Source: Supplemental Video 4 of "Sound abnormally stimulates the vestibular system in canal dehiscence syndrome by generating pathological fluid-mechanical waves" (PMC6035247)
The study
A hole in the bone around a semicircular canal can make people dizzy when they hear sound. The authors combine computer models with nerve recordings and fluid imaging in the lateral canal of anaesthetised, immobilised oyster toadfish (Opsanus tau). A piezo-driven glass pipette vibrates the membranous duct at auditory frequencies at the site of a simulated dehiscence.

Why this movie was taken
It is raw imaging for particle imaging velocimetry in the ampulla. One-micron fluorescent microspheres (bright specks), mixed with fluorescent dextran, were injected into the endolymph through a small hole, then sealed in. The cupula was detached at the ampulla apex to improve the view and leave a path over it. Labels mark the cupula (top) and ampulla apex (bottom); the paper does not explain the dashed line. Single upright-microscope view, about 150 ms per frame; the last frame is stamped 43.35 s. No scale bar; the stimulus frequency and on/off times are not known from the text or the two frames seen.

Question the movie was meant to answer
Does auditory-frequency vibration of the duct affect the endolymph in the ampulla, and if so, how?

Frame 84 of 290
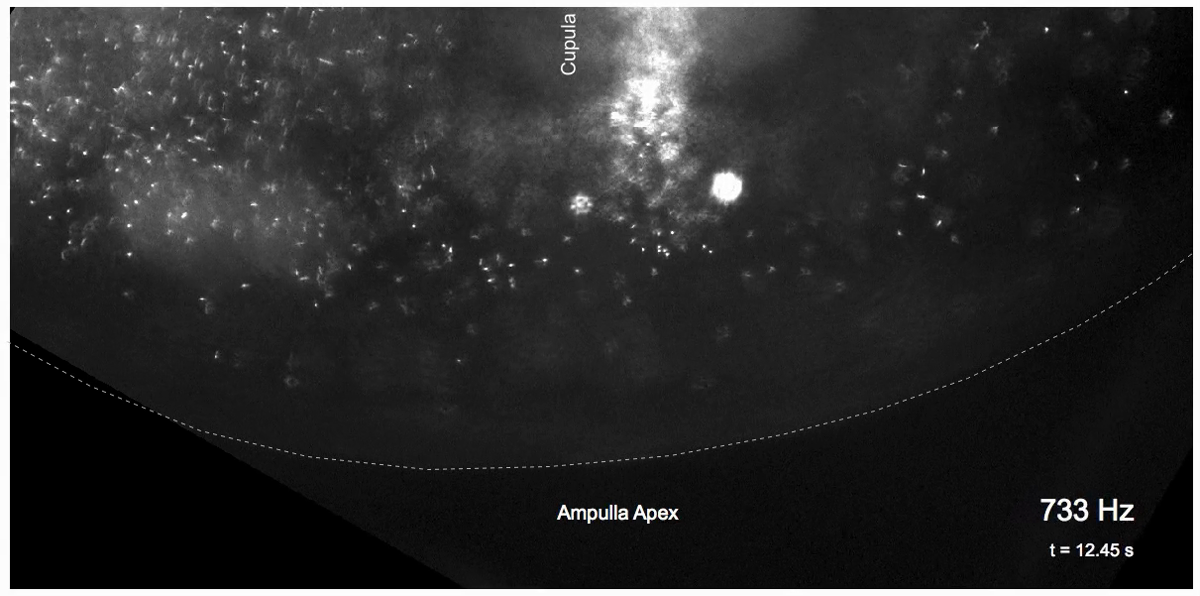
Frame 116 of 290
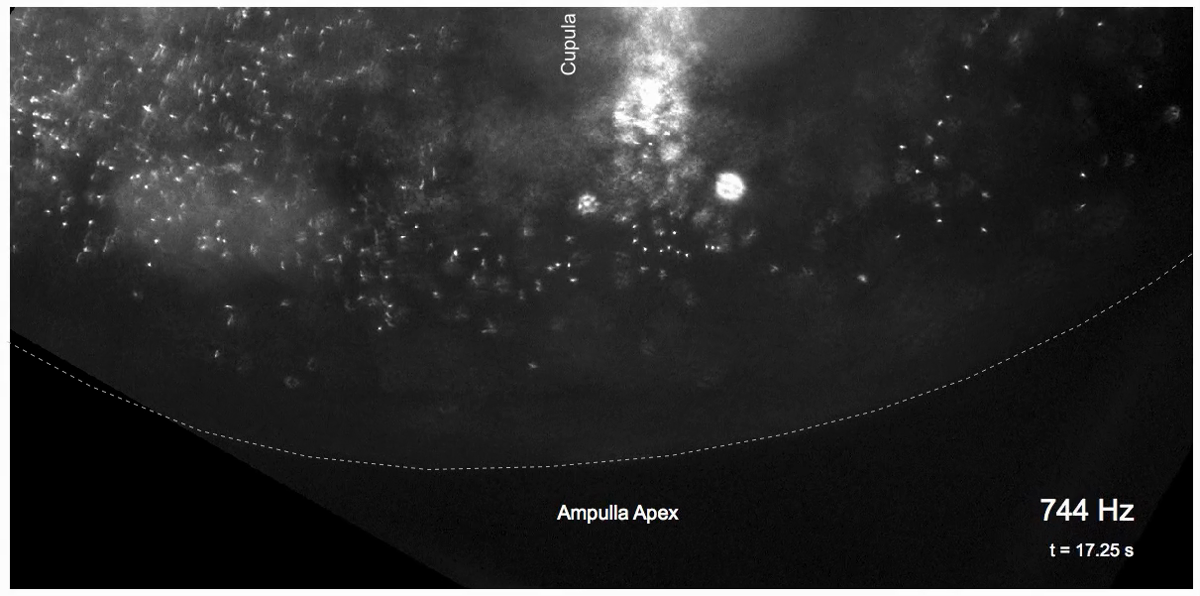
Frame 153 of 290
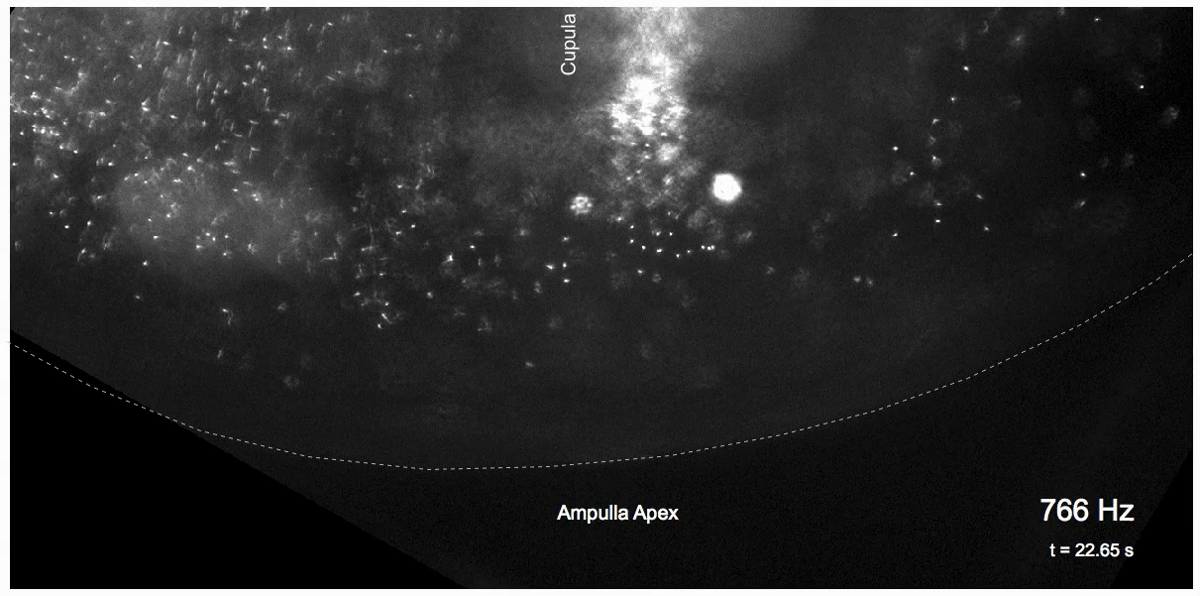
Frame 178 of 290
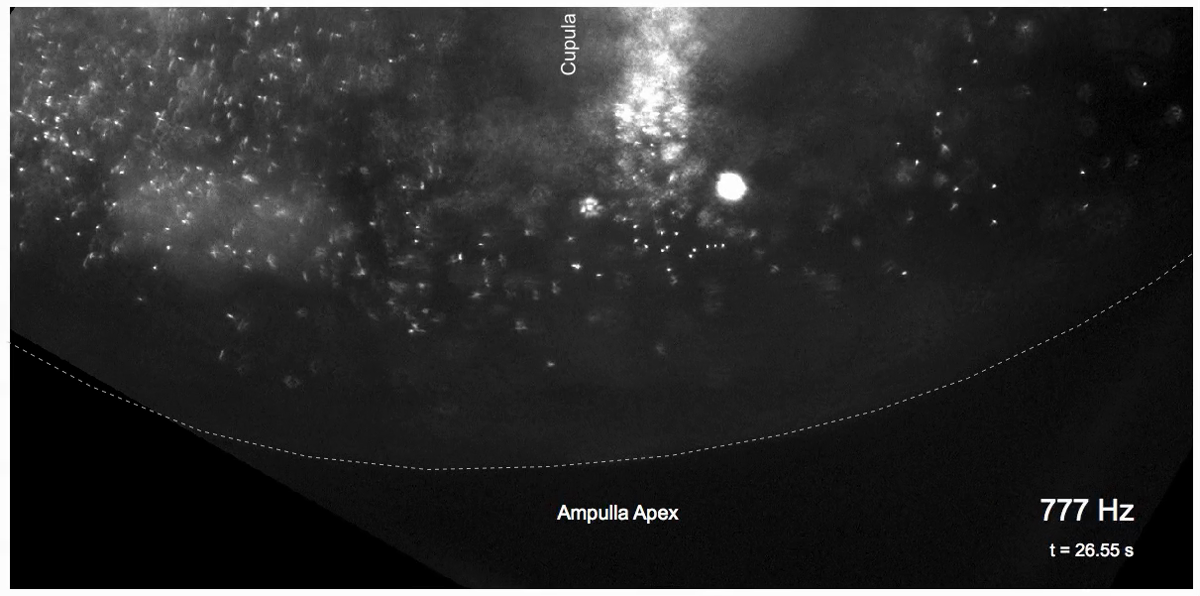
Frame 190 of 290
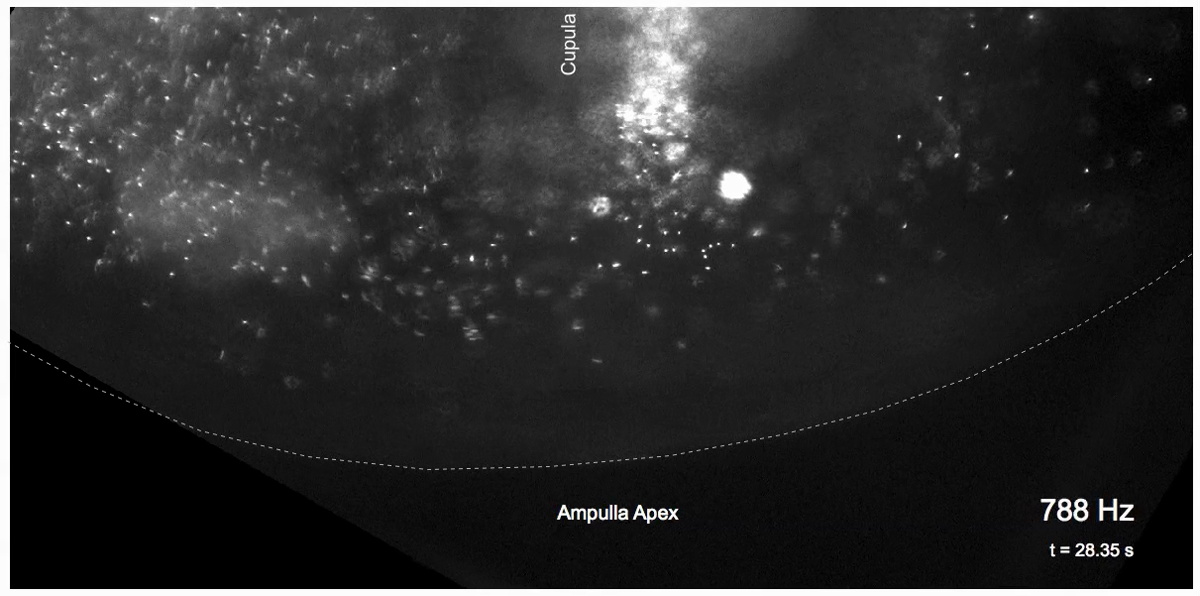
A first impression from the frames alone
Net endolymph flow changes sign twice within a narrow drive band: forward at 733-744 Hz, backward at 755 Hz, near zero at 766 Hz, forward again from 777 Hz. Seen: under 733-744 Hz, beads across the gap travel together toward the sparse side. Under 755 Hz they stop and then run back with growing speed. They nearly stall at 766 Hz and move forward again after 777 Hz. A gap bead tracked by eye on the sheets gives back only part of its forward travel. During the reversal, gap fluid and cupula move back together. Established: an elastically returning cupula that displaces fluid through the bypass should push gap fluid the opposite way to itself. Inference: shared backward motion therefore favours a true reverse drive over recoil. If the sign follows frequency, nearby tones could produce opposite rotation signals in one ear. Such sharp tuning could come from wave interference in the labyrinth, but equally from a resonance of the pipette and piezo that changes its amplitude or axis of motion.

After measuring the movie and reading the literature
Inner-ear fluid flow flips direction between neighbouring tones
In one recording of a toadfish ear canal vibrated at stepped tones, the fluid flows forward at 733-744 Hz, turns back at 755 Hz, nearly stops at 766 Hz and flows forward again from 777 Hz; the paper's own velocity graph already plots these sign changes.

The cause of the sign flips cannot be tested here: there is one ascending run, no repeat at 755 Hz, no second flow movie (the other three are simulations) and no record of the pipette's motion in the passages read. What can be tested is whether the fluid reverses, and whether elastic recoil would do it.

The fluid reverses. Beads in the gap below the detached cupula run forward at 733 and 744 Hz, slow within about 5 frames of the switch to 755 Hz, then run backward with growing speed to about -1.1 px/frame. Flow fades to zero during 766 Hz and resumes forward at 777 Hz. Of 28 gap beads followed through the switch, 26 moved backward and none forward; all 23 that had been moving forward reversed. Late in 766 Hz only 1 of 47 moved appreciably, and 25 of 26 moved forward after the 777 Hz step. Beads gave back about a third of their travel. Beads also crept backward before, at 700-711 Hz, by a median of 3 px against 15.

My first drift check was faulty because it contained the overlaid dashed line. The repeat without it cannot exclude small shifts of the tissue. A rigid shift still cannot explain beads moving by 15 px beside others moving 3 px, or fluid rising on one side of the cupula and sinking on the other.

Recoil makes a different prediction, and the movie contains the test. When the 800 Hz label vanishes the cupula swings back, yet the fluid beneath continues forward for the remaining 9 s; none of 45 beads ran back. At 755 Hz fluid and cupula go back together, opposite in sign to scaled free decay. The first 4-5 frames do look like recoil. A driven reversal is therefore the better inference, from one off-event. Unequal reflection of two waves, the authors' account, is likely; a change in the pipette's axis of motion is not excluded.

The finding is in the source paper. Fig. 5B plots signed velocity with the same order: forward at 733-744, backward at 755-766, forward from 777 Hz (eye-read bars, 9 of 10 signs agreeing, 722 Hz not). The text says that direction can switch with frequency, and reviews repeat it. What remains is a caution: flow outlasts the drive, so the weak 766 Hz bar may be carry-over from 755 Hz.

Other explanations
1) Recoil of cupula or duct: the post-drive control came out against it (0 of 45 tracks backward). It does fit the first 4-5 frames of 755 Hz. A duct recoil masked by cupula return is conceivable. About 8%. 
2) Pipette/piezo resonance changing axis or amplitude: no tip spectrum in the Methods passages read, only scaling by stimulus amplitude. Amplitude alone should not flip a rectified flow; an axis change could. Untested, about 30%. 
3) Static pipette step: should give a transient, but backward flow grows through 755 Hz; pipette not in view. About 5%. 
4) Rigid drift: small drift not excluded, but it cannot give beads -15 px beside beads -3 px nor opposite vertical motion on the two sides. 
5) Carry-over from the previous tone: seen in the first 5-8 frames of 755 and 766 Hz; it has the wrong sign to create the 755 Hz reversal but accounts for most of the early 766 Hz backward flow. 
Percentages for 1-3 overlap with the wave account in part and are judgements.

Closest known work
Nearest: PMC6035247 (opened, source): same experiment, same sign changes in Fig. 5B; left over are the time course and the post-drive control. 
PMC7477384 (opened): pumping in either direction depending on frequency; no 11 Hz-scale detail in passages read. 
PMC6520623 (opened): same mechanism; toadfish afferents excited at 422 Hz, inhibited at 850 Hz. 
PMC10294846 (opened): reviews frequency-dependent reversal after dehiscence, citing Carey 2004 and Grieser 2016 (neither opened). 
PMC2944263 (opened): valveless pumps whose net flow can reverse with frequency, in bench tubing at a few Hz; same class of behaviour, different system.

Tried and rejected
Correlation script failed on a small window; 3-frame lag saturated at 25 px for 788-800 Hz, replaced by 2-frame lag. Ensemble PIV was sparse at 755 Hz (3 gap blocks, all backward) and gave none at 766 Hz, so kymograph and tracks were used. First tracking included dashed-line marks, redone without. The first drift check contained the dashed line and is withdrawn; the black-corner edge test failed to find an edge and says nothing. My first reading of Fig. 5B by bar centres seemed shifted by 11-20 Hz; left edges, checked on the 800 Hz peak, remove the shift.

